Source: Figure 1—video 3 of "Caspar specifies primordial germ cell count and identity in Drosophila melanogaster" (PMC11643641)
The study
The authors examine what Casp, the fly orthologue of human FAF1 and known from immune signalling, does in the early embryo when the mother's supply is reduced. They use hatching counts, larval cuticles, live imaging and antibody staining.

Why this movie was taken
It is one of three live recordings, one each for control (w1118), casp-lof and casp-lof/Df, made to follow development over time. According to its caption this one is casp-lof/Df: an embryo from a mother carrying a piggyBac insertion allele of casp (a strong hypomorph, not a null) over a chromosomal deficiency for the region. The genotype is not printed in the frames. Single panel, transmitted bright-field light, no fluorescent marker; dechorionated embryo under halocarbon oil, 20X, one constant focal plane. Images were taken every 5 min; the printed clock runs from 00:00 to 08:15, read as hours:minutes. Scale bar 40 µm. The embryo's exact age at the start is not stated.

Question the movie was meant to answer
How does the embryo's shape and internal organisation change over about 8 h, and how far does its development go?

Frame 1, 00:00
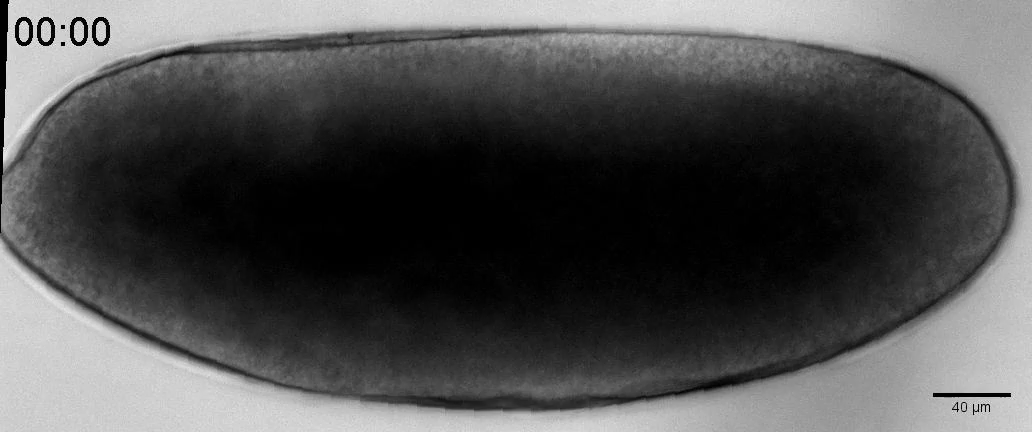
This is a single fly embryo inside its vitelline membrane, starting life on what its mother packed into the egg: yolk, mRNAs and proteins, with Casp in short supply here. In normal *Drosophila*, nuclei first divide without cytokinesis in a shared cytoplasm, most move to the cortex, and pole cells (the future germline) bud at the posterior. Membrane then grows in between the cortical nuclei to make an epithelium of about 6,000 cells, and gastrulation and germ-band extension follow. The zygotic genome takes over gradually along the way. The recording asks how far this programme runs when maternal Casp is strongly reduced.

At this moment the embryo shows no sign of being cellular. Dense yolk and lipid scatter light and make the centre nearly opaque, grading into a paler, granular periphery where the light path is shorter. I see no distinct clear cortical rim, cell outlines, furrows or pole cells, and the contents nearly fill the membrane. That fits an early syncytial embryo, probably before the nuclei have settled at the cortex. An unfertilised or already stalled egg could look the same, since nuclei cannot be seen without a marker. A clear cortical layer, then inward-growing membranes, would show that development is advancing. The narrower end is probably anterior, but nothing here confirms it.

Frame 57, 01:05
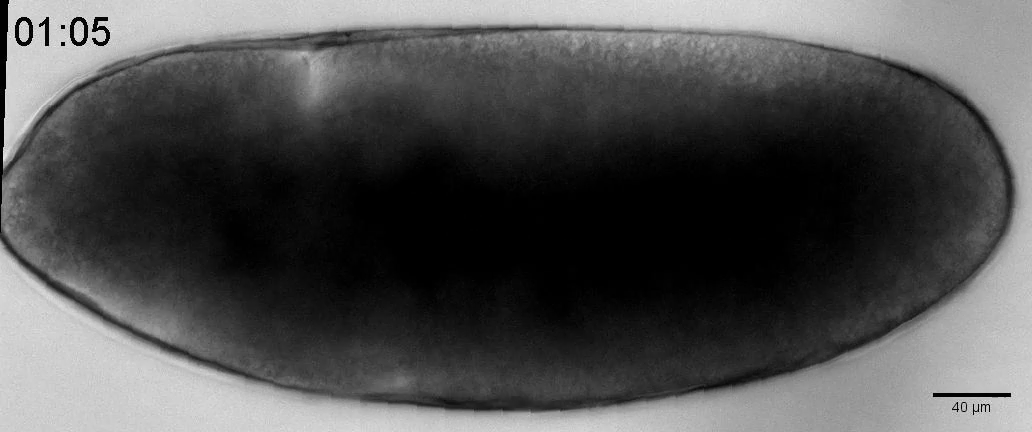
The embryo's surface has become contractile, but the embryo still shows no sign of becoming cellular. From about 00:20 it pulls away from the vitelline membrane in local, short-lived spots: first on one flank near the narrower end, then on both flanks at mid-length (00:40), then at several places including the narrow pole (00:55). Now one flank carries a sharp indentation about a third of the way from that pole, with a faint counterpart opposite. Paired dents suggest partial ring-like constrictions, probably actomyosin contracting in the shared cortex and moving cytoplasm and yolk.

In normal syncytial embryos, cell-cycle signals drive brief cortical contractions and cytoplasmic flows. Here the shifting sites suggest poor spatial coordination, though 5-min sampling cannot establish a rhythm or wave. The newest dent lies near where a cephalic furrow might form, but there is no clear cortical layer to fold. The activity argues against an inert egg, but does not prove that nuclei are dividing.

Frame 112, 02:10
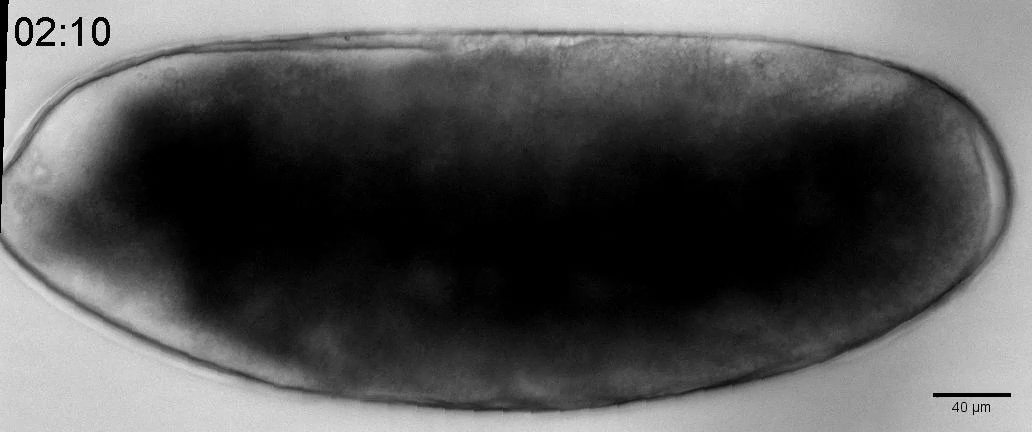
The embryo goes from fleeting surface dents to movements that shift its whole contents, still with no sign of cells. Until 01:35 the dents keep relocating: the 01:05 dent has gone by 01:15, when a similar sharp one appears toward the blunt pole. That transience rules out the cephalic furrow I raised earlier. Then a deeper detachment appears to travel: it opens along one flank at 01:35, is deepest about 70% of the way to the blunt pole at 01:40, and reaches that pole by 01:55, covering roughly 130 µm in 15 min. Probably a zone of cortical actomyosin contraction sweeps along the embryo, although 5-min sampling could also string separate contractions together.

Between 01:50 and 01:55, as that detachment arrives, the opaque yolk abruptly withdraws from the narrow end. By 02:10 it has retreated slightly further, leaving a tongue toward the pole and a clear zone with a few round bodies. The clear zone passes about as much light as the oil outside, which favours perivitelline fluid, but its blurred inner edge leaves yolk-poor cytoplasm possible. Local leakage is another alternative.

The round bodies could be vesicles or droplets, and I see no pole-cell cluster at either pole. Normal blastoderm would give an even clear rim all round, so this uneven clearing suggests disorganisation rather than progress.

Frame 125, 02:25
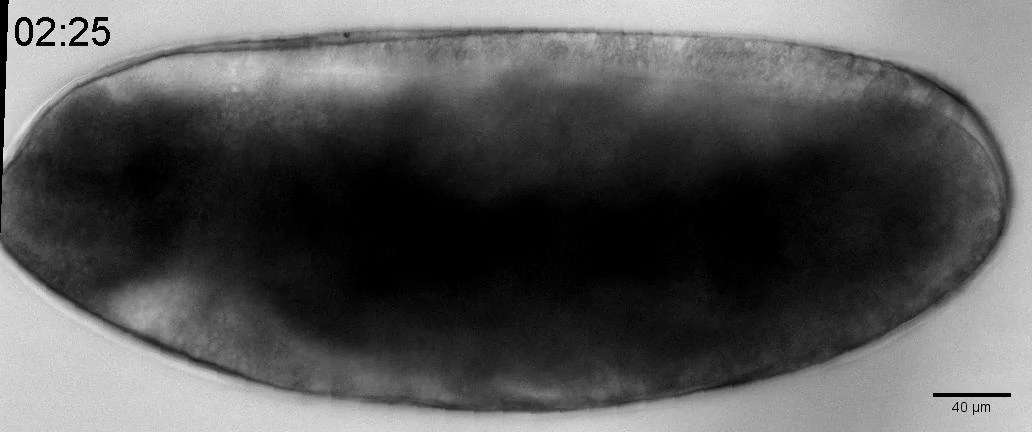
The embryo sends its yolk back into the narrow end, so the clearing was reversible. The yolk withdraws a little further until 02:15. It then surges forward within one 5-min interval, its front advancing about 25–45 µm over most of the lobe, and by 02:25 it fills the pole. That is far too fast and directed for diffusion. It fits bulk flow of a shared, undivided cytoplasm, probably pushed by cortical actomyosin contracting elsewhere and relaxing at this pole. The reversal also weakens the idea of simple leakage.

The displaced clear material now lies along the flanks, with pockets on both sides just behind the refilled pole. They leave a broad waist in the yolk, possibly a new partial constriction. Meanwhile the blunt pole refills its gap by 02:15, then draws slightly away again on one side.

Along one flank of the blunt half, a pale granular layer up to about 20 µm deep has appeared by 02:20 and carries small round outlines. These could be blebs, vesicles or the first cells, but they form on this flank only. The embryo still shows no even cortical layer all round and no pole cells. It remains mechanically active, but this movement does not build an ordered blastoderm.

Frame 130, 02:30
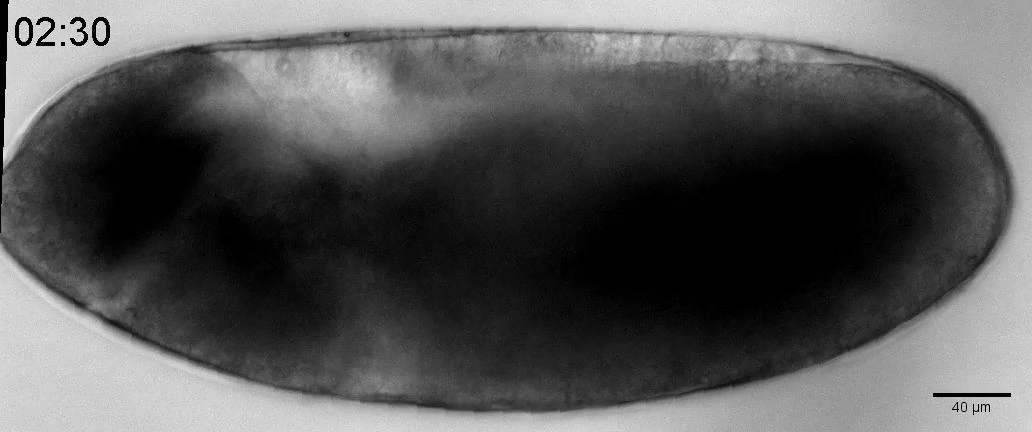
The embryo makes its largest single rearrangement so far, and the waist of 02:25 becomes an oblique cleft that begins to partition the yolk. On one flank, the yolk retreats to leave a deep clear pocket reaching roughly 50 µm inward. On the opposite flank, yolk fills most of the other pocket and leaves only a small notch. A thin pale line now runs slantwise from that notch toward the clear pocket, cutting off a lobe at the narrow end. A fainter pale patch nearer mid-length starts to set the middle yolk apart from the denser mass in the blunt half. Cortical actomyosin probably tightens along the cleft and relaxes elsewhere. Whether membrane lines the cleft cannot be told from one plane.

Part of the clear material looks like fluid outside the embryo, because a crisp edge bounds the narrow lobe. Along the blunt half of the same flank, a sharp surface line has separated from the vitelline membrane, with small rounded bodies in the gap. Beneath that line the embryo's own surface also looks cobbled in places, with round outlines several micrometres wide. Blebs or shed droplets could account for the bodies in the gap, while the cobbles beneath could be the first cells or cortical vesicles. The blunt pole, meanwhile, refills its gap. I see no continuous row of cells all round, so this is partitioning without an ordered blastoderm.

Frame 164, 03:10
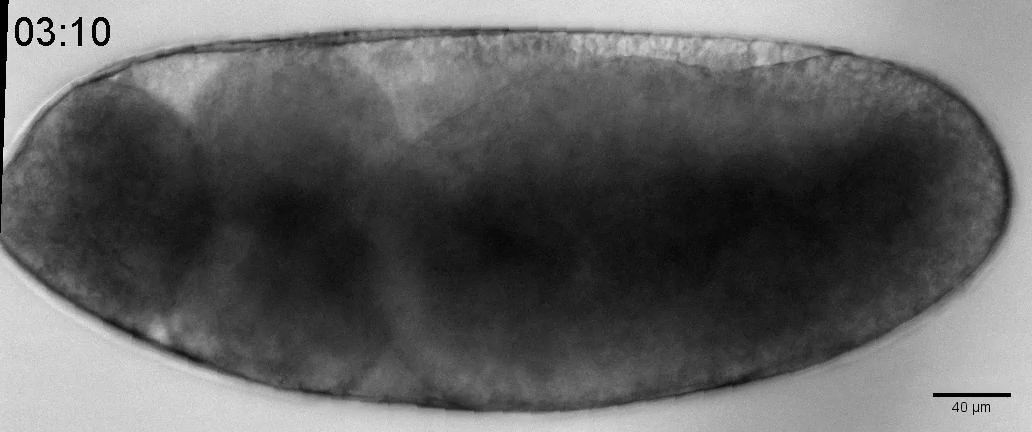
The embryo now holds its contents as three rounded lobes, separated by constrictions that last longer than the earlier dents. By 02:35 a pale band crosses the yolk about 40% of the way from the narrow pole, and with the oblique cleft of 02:30 it outlines narrow, middle and blunt masses. The band stays in that place, although it blurs around 03:00. The blunt mass shows a smooth convex front at 02:45 and 03:00, and from 02:55 the narrow lobe has a crisp, rounded edge. The middle lobe swells into the clear pocket and nearly fills it by 03:10, leaving wedge-shaped clefts on either side.

The smooth, convex outlines suggest membrane-bounded cytoplasm under cortical tension, probably squeezed by partial actomyosin rings. They also strengthen the reading that the clear pockets are fluid outside the embryo. One focal plane cannot show whether the lobes are still connected, but their size rules out ordinary blastoderm cells.

Along the blunt half, closely packed pale bodies remain in the gap beneath the vitelline membrane. Beneath the sharp surface line, and toward the blunt shoulder, small round outlines also cobble the embryo's surface. Two layers of such bodies raise the possibility of local cells, but blebs and vesicles fit too, and no continuous epithelium surrounds the yolk.

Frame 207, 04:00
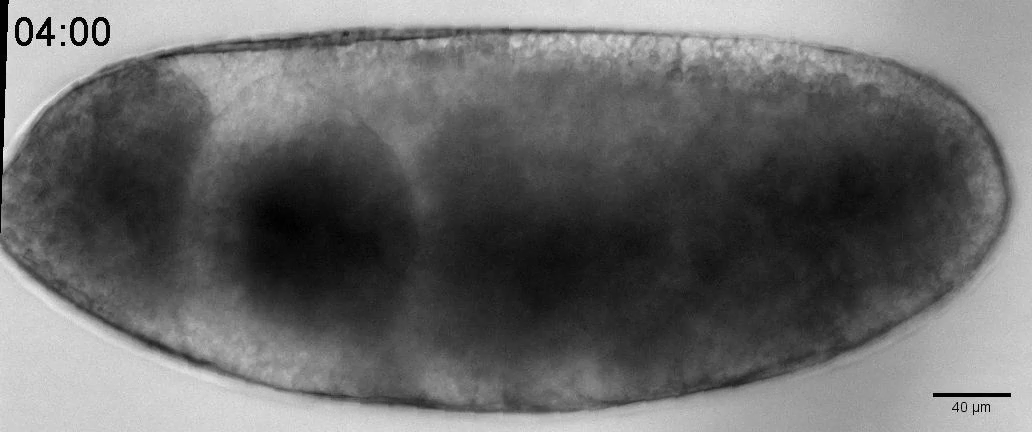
The embryo sharpens the division of its yolk into three masses, and the middle one compacts into a dense ball. The boundaries blur first, around 03:15–03:30, and then clear up: distinct pale bands separate the masses on both sides by 03:40, near the positions they held before. Between 03:50 and 04:00 the middle yolk rounds up to roughly 90 µm across. Cortical or membrane tension probably drives this. A faint curved outline lies outside part of the ball, so some clear material there may be yolk-poor cytoplasm or tissue around it, not only fluid outside the embryo.

Along the blunt half, the sharp line beneath the pale bodies fades as the cobbled layer thickens. Part of this layer also moves: between 03:40 and 04:00 a ring-shaped body about 6 µm wide slides roughly 40 µm toward the narrow pole, with neighbouring texture moving the same way. A sheet pulled from one side or the tail of the bulk flow could carry it, and the distance is too great for passive jiggling. Small round outlines also show just inside the narrow pole. They strengthen the case for local cells, though blebs or vesicles remain possible. I still see no continuous epithelium or recognisable gastrulation, so any cellularization looks patchy.

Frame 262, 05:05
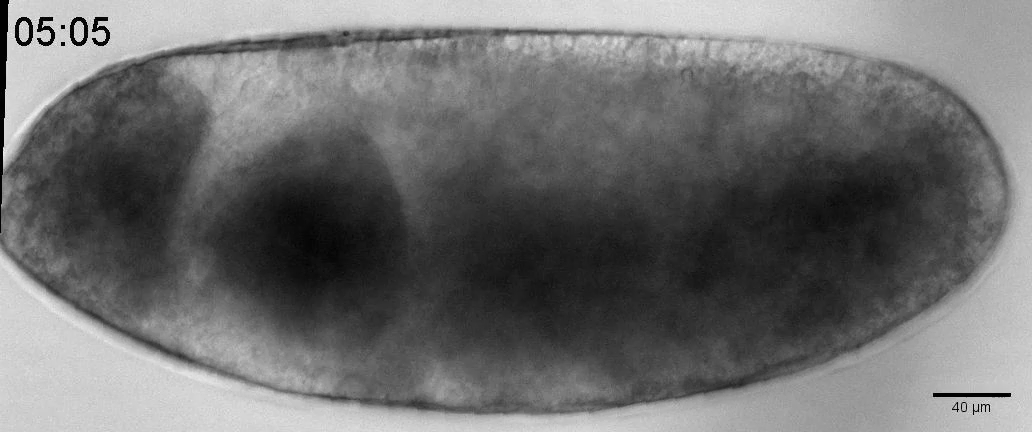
The embryo shifts from large movements to slow, local change. Its motion dies down from about 04:00 and is low by 04:30, and its three yolk masses then stay in place with no surging. The middle mass stops being a near-round ball: from about 04:20 its far edge sharpens, while its near side tapers to a blunt point only about 5 µm closer to the narrow-pole lobe. A lasting boundary, perhaps membrane or a sheet of cells, probably now holds these masses apart. The flank layer that was sliding at 04:00 also comes to rest by 04:05–04:10.

Along the blunt half, that flank's pale layer persists and looks more like a palisade, with upright outlines. The dark yolk beneath it draws back by roughly 6–12 µm, leaving a broader, paler zone. Faint rounded outlines also show in the clear wedge beside the narrow lobe, so that wedge probably holds cells or vesicles, not just the outside fluid I favoured at 02:30. Cellularization in patches is therefore more likely, although nuclei cannot be seen. I can make out no recognisable germ band, segments or organ, so prolonged activity has not meant orderly morphogenesis.

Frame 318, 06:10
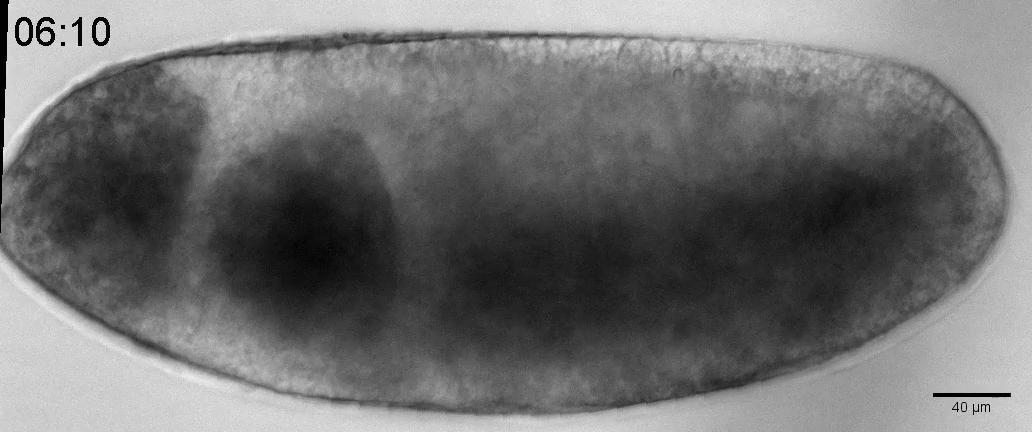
The embryo has almost stopped moving and now only settles slowly, without advancing in form. Its three masses keep their places. The middle one draws in by roughly 5 µm on its blunt side, and its outline facing the narrow lobe becomes fuller and rounder, although its nearest tip hardly moves. Pale bands separate it clearly from both neighbours. Sustained tension at a boundary could do this, but so could a slow overall shortening, since the blunt pole of the envelope has been creeping inward too.

In the blunt half, dense yolk keeps withdrawing from the palisade flank, by another 6 µm or so, while its edge on the opposite flank stays nearly still. The yolk is therefore shifting to one side. Yolk-poor cytoplasm or cells could fill the widening pale zone, but I see no clear cell outlines deep within it.

The palisade-like layer persists, and one ring-shaped body just beneath it moves only about 4 µm in the hour. In normal germ-band extension, cells travel much further in that time, so I see no such tissue flow here. Stable upright outlines favour cells over short-lived blebs, but do not show that those cells are dividing or differentiating.

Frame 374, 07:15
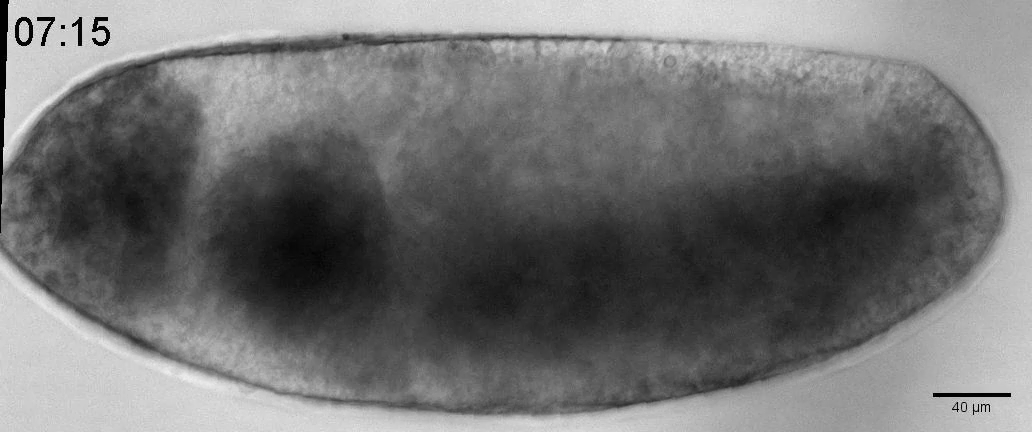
The embryo only drifts and settles, and its form still does not advance. The three yolk masses remain in place. The middle one loses another 5 µm or so on its blunt side, at about the same pace as in the hour before, although that edge becomes less crisp. The palisade layer over mid-embryo drifts about 4–5 µm toward the narrow pole, and the rim on the opposite flank moves 2–3 µm the same way. The layer near the blunt shoulder and the narrow lobe move by about 1 µm or less. Because both flanks move together, and the blunt end of the envelope flattens and creeps inward, slow shrinkage under the oil is a likelier cause than active tissue flow.

The palisade keeps upright outlines in many places, with small round bodies among them, so I cannot tell whether its cells, if they are cells, are loosening or degenerating. The ring-shaped body moves about 7 µm over the hour, partly toward the surface and partly along with the layer. Dense yolk beneath the layer withdraws a further 5 µm.

Yolk in the narrow lobe breaks into more distinct clumps, with rounded bodies around its margin. I see no segments or organised germ band, so the embryo increasingly looks arrested, though bright-field cannot show whether its cells or nuclei are dying.

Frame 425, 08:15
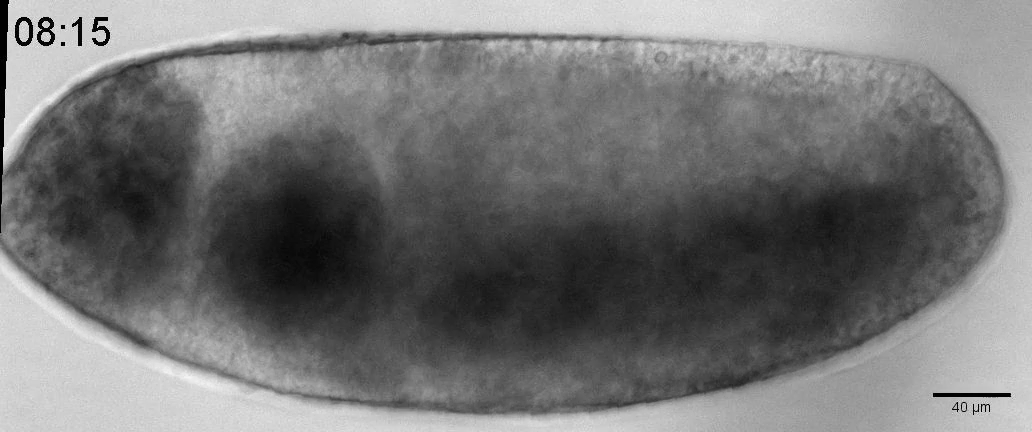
The embryo ends the recording mechanically quiet, with its three yolk masses still in place and no new structure. Only slow adjustments continue. The middle mass draws in about 5 µm more where it faces the blunt half, and the mid-embryo palisade layer drifts another 4–5 µm toward the narrow pole, carrying the ring-shaped body with it. The blurred yolk edge in the blunt half retreats about 5 µm further from the palisade flank. Since 04:00 that edge has moved roughly 20–30 µm, the most persistent internal change of the last hours. Slow shrinkage, sinking yolk or a thickening pale layer could each contribute. The layer itself does not become a clear epithelium. The narrow lobe stays clumped and mottled, perhaps as yolk platelets coalesce or cytoplasm degenerates.

A normal embryo that was syncytial at the start would by now have gastrulated and extended its germ band, and at 25 °C would probably be retracting it. The companion control starts later in development, with cells already forming, and folds a cephalic furrow by 01:00. This embryo shows contraction, partitioning and at most patchy cellularization, so development appears arrested. That fits failure with reduced maternal Casp, but one unlabelled embryo cannot establish the cause, the first failing step or death.

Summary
An early fly embryo runs on maternal supplies: nuclei divide in a shared cytoplasm, and actomyosin and new membrane at the cortex then shape it into an epithelium. This embryo, reportedly short of maternal Casp, stays mechanically active for about four hours without visibly completing that sequence. At 00:00 it fills its membrane, with no cells visible. From about 00:20 its surface pulls inward at shifting sites, probably through cortical actomyosin, and between 01:35 and 01:55 one detachment appears to sweep along a flank to the blunt pole. Its yolk leaves the narrow end at 01:50–02:15, then surges back about 25–45 µm within 5 min, as an undivided cytoplasm would allow. The largest rearrangement follows at 02:25–02:30. By 02:35 clefts outline three yolk masses, which round up by 03:10, blur, and separate sharply again from 03:40. Motion dies down between 04:00 and 04:30, and the masses keep their places to the end. A palisade-like layer on one flank of the blunt half may be patchy cellularization. The yolk beneath it slowly withdraws by 20–30 µm after 04:00. Whether the masses are fully enclosed by membrane or cells remains unknown.

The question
The movie answers this partly. The change in shape and organisation is clear: uniform contents (00:00), surface contractions and bulk flow (00:20–02:30), then three masses (outlined by 02:35, stable from about 03:40). How far development goes is less clear. The embryo shows at most patchy cellularization, and I could recognise no continuous blastoderm, pole cells, ordered gastrulation, germ band or segments. From about 04:30 it changes only slowly, partly by a small overall shrinkage, so it appears arrested, though slow change does not establish death. The companion control already has a columnar cell layer at 00:00 and a cephalic furrow by 01:00, so the clocks of the two embryos do not start at the same stage. The companion casp-lof embryo also gathers its yolk into rounded masses, so this partition is not unique to one embryo. Bright-field cannot show nuclei or cell fate, one focal plane may miss structures, and one embryo per genotype cannot tie the failure to Casp.

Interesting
1. The yolk reverses direction between 02:15 and 02:20, soon after a detachment appears to sweep to the blunt pole. In normal embryos, cortical contractions drive flows that spread the nuclei (PMC10645513), and Casp is reported to influence nuclear and centrosome migration in the early cycles (PMC12352277). Contraction may therefore have lost its coordination with the nuclear cycle. I am confident of the reversal, but not of its cause. Imaging myosin and histone markers every few seconds, in mutant and control, would test this; locally inhibiting Rho kinase should stop the flow if contractility drives it.

2. The yolk divides into three masses at two sites that hold from about 02:35 and re-sharpen after blurring. Ectopic furrows or a sheet of cells could separate them. I am confident of the partition in this plane, but unsure whether it is complete. A membrane marker in 3D would show the boundaries, and dye injected into one mass would show whether they connect.

3. The palisade forms along one flank of the blunt half. A ring-shaped body in it slides about 40 µm between 03:40 and 04:00, then the layer stops and later drifts only a few micrometres per hour. Cells may form only locally, or these may be blebs. My confidence that they are cells is low to moderate. Membrane and nuclear markers, plus a death reporter, would distinguish these.

